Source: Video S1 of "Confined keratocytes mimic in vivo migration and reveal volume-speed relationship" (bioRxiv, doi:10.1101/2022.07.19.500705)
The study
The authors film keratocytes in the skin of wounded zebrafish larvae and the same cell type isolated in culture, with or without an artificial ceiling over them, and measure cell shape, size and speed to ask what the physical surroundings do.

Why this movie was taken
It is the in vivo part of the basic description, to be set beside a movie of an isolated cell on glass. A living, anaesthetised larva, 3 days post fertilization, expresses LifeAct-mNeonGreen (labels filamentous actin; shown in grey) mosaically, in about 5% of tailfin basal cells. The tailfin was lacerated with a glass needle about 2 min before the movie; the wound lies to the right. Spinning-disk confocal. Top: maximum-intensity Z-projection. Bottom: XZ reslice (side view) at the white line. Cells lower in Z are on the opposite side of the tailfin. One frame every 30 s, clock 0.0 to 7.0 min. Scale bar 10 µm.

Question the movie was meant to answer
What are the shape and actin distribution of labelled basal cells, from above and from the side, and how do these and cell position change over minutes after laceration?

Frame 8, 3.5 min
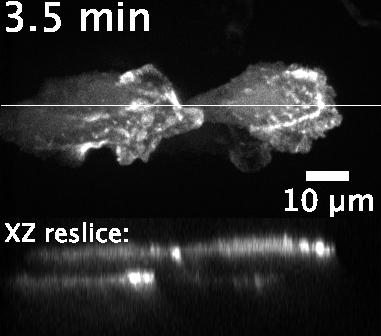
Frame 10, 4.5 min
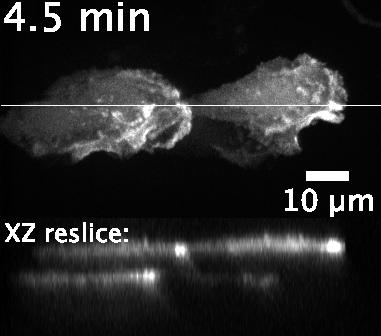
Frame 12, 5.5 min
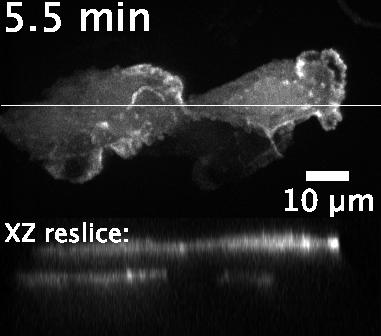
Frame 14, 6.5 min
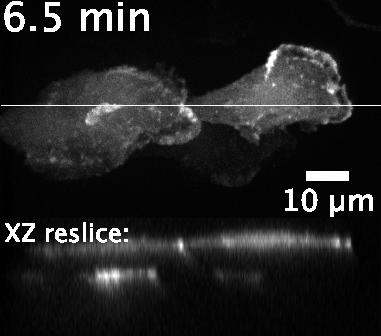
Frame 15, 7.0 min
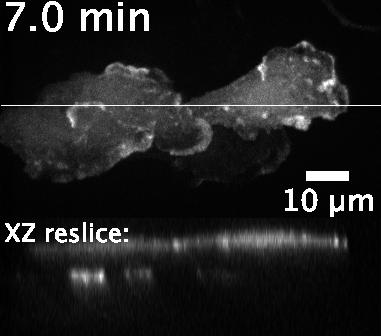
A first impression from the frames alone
Cells on both fin faces send actin-rich edges away from the wound at the same time, at crawl-like speed. Seen: from 5.5 to 7.0 min the arc in the opposite-face follower moves rearward in every interval, by roughly 14-15 µm in total (about 10 µm/min by eye). In the same 1.5 min the lead cell's bright side edge slides rearward by roughly 8-9 µm. The arc is at least as fast as the earlier wound-directed crawl (about 6 µm/min). The opposite-face follower's wound-facing edge in profile also drifts back after 4.0 min, and a gap opens in its profile by 7.0 min. The notes record these movements separately and describe the end state as scattered protrusion. Inference: two cells on opposite faces may share a delayed rearward or lateral repolarisation, through a reversed or overshooting cue, elastic recoil of the fin, or actin waves running along cell edges once net crawling has stopped. The strand's backward slip of about 2-3 µm explains only part of the motion.

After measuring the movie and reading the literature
Actin ripples run backward along two stalled cells
In one wounded zebrafish fin, actin-rich ripples slide backward along the sides of 2 of 4 labelled skin cells, one on each fin face, after crawling stalls, while a third cell pushes toward the wound at the same moment, so a shared reversal of the two faces is not shown.

After a fin wound, basal skin cells crawl to the wound for minutes and stop. Do cells on opposite fin faces then turn their protrusions backward together? The tests this needs, many larvae and onset times compared with chance, cannot be run: there is one in vivo movie and two events.

The movements are real in 2 of 4 labelled cells. The arc in the opposite-face follower runs back 14.9 µm between 5.5 and 7.0 min, in 3 of 3 intervals, and the side view places it on the lower face. The lead cell's bright side edge runs back 8.6 µm. The surrounding tissue slips back only about 2.3-3 µm, and the lead front stays in place, so recoil of the fin is a minor part.

Coordination is not supported. In frames 13-15 the same-face follower pushes a lobe 9.3 µm toward the wound in one minute. A fold on the lead's lower flank begins moving back near 4 min, before the supposed onset. The gap in the follower's profile comes from the fixed section line leaving the cell; the signal just below the line is unchanged.

Some rearward slip predates the stall. While the lead crawled, its bright upper corner lagged the front by about 3.5 µm/min, at every setting tried. This could be compared in 1 of the 2 cells only. It does not explain everything: the late edge lags the front by about 6.3 µm/min, and in the lab the motion changes from about 3 forward to 5.9 backward. An automatic comparison of flank profiles during the crawl gave rearward shifts in only 4 of 6 intervals on each flank. So ordinary ruffling that carries on after the stall is the best account, at about 0.6, and the higher late speed is unexplained. Lost grip and a shared signal both remain possible; neither adhesion nor any signal was imaged. Border waves and folded ruffles cannot be told apart at 30 s per frame.

The paper reports ruffling and brief migration; its figure of this cell ends near 3 min, and none of its five figures, nor the supplement parts read, tracks edges. The nearest paper, from the same group and preparation, already describes borders that protrude and retract during and after the crawl. Travelling waves are known in strongly adhering keratocytes and rearward bulges in poorly adhering Dictyostelium. What is left as new is a pair of speeds in two cells of one larva.

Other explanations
(1) Elastic recoil or drift. FOR: strand and upper follower shift back about 2.3-3 µm. AGAINST: that is about one sixth of the arc motion and a third of the lead edge's; the lead front stays. As sole cause 0.03; as contributor, likely. (2) Shared delayed rearward repolarisation of both faces. FOR: both features appear within about a minute of each other; lab direction does reverse on the lead and the late speed is higher than the early one. AGAINST: 2 of 4 cells; one cell protrudes to the wound at 9.3 µm/min at the same time; the lead's lower fold starts earlier. No shuffled-onset test is possible with two events. 0.1. (3) Edge slips because grip is lost at the stall, which would also raise the speed. FOR: poorly adhered Dictyostelium shows faster rearward bulges. AGAINST: no adhesion or traction readout. 0.15. (4) Arc belongs to another cell: XZ places it in the lower plane; the fainter lower cell lies to the right, at x about 200-280. 0.05. (5) Lead turns or widens sideways at a blocked front: its centroid moves in y from 107.9 to 93.3 in frames 7-14; compatible with the best explanation. Remaining about 0.07 unassigned.

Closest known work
Nearest: PMC7721437 (opened in passages; Kennard & Theriot 2020, same preparation): borders 'protrude and retract on a sub-minute timescale, reminiscent of actin ruffling'; later the protrusive actin is retracted and junctions protrude and retract on a small scale for about 30 min; cells moving away from the wound were never observed in unstimulated larvae. Same: cell type, wound, phase after crawling. What is left as new: speeds of rearward flank features in two cells, one per face. PMC3305346 (opened in passages): Dictyostelium edge bulges run front to back in the cell frame, are stationary on the substrate when adherent and move rearward when not. Differs: organism and speed (10.9 and about 36 µm/min); the early corner here is not stationary but moves forward. PMC3086868 (opened in passages): travelling protrusion waves in isolated keratocytes at high adhesion; in vitro, along the leading edge. PMC11361710 (opened in passages): Arp2/3-dependent lamellipodia of basal keratinocytes after burn; no rearward edge motion in the passages read.

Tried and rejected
Equal cell-frame speed before and after the stall: rejected (-3.5 vs -6.3 µm/min relative to the front); the earlier apparent match came from subtracting tissue drift from the late value only. Steady rearward shift of whole flank profiles during the crawl: not established (4 of 6 intervals on each flank); late lower flank also inconsistent (17, 10, -19 px). Fin recoil as sole cause: rejected. Whole-field phase correlation: locks on the fixed line. Template matching on the lead body late, and on the rear of the lower follower: jumping shifts, not used. Real gap in the follower: rejected. Uniform rearward protrusion by all cells: rejected. Saturation count: includes burnt-in text and line, not used. Videos S2-S4 as controls: not a test.

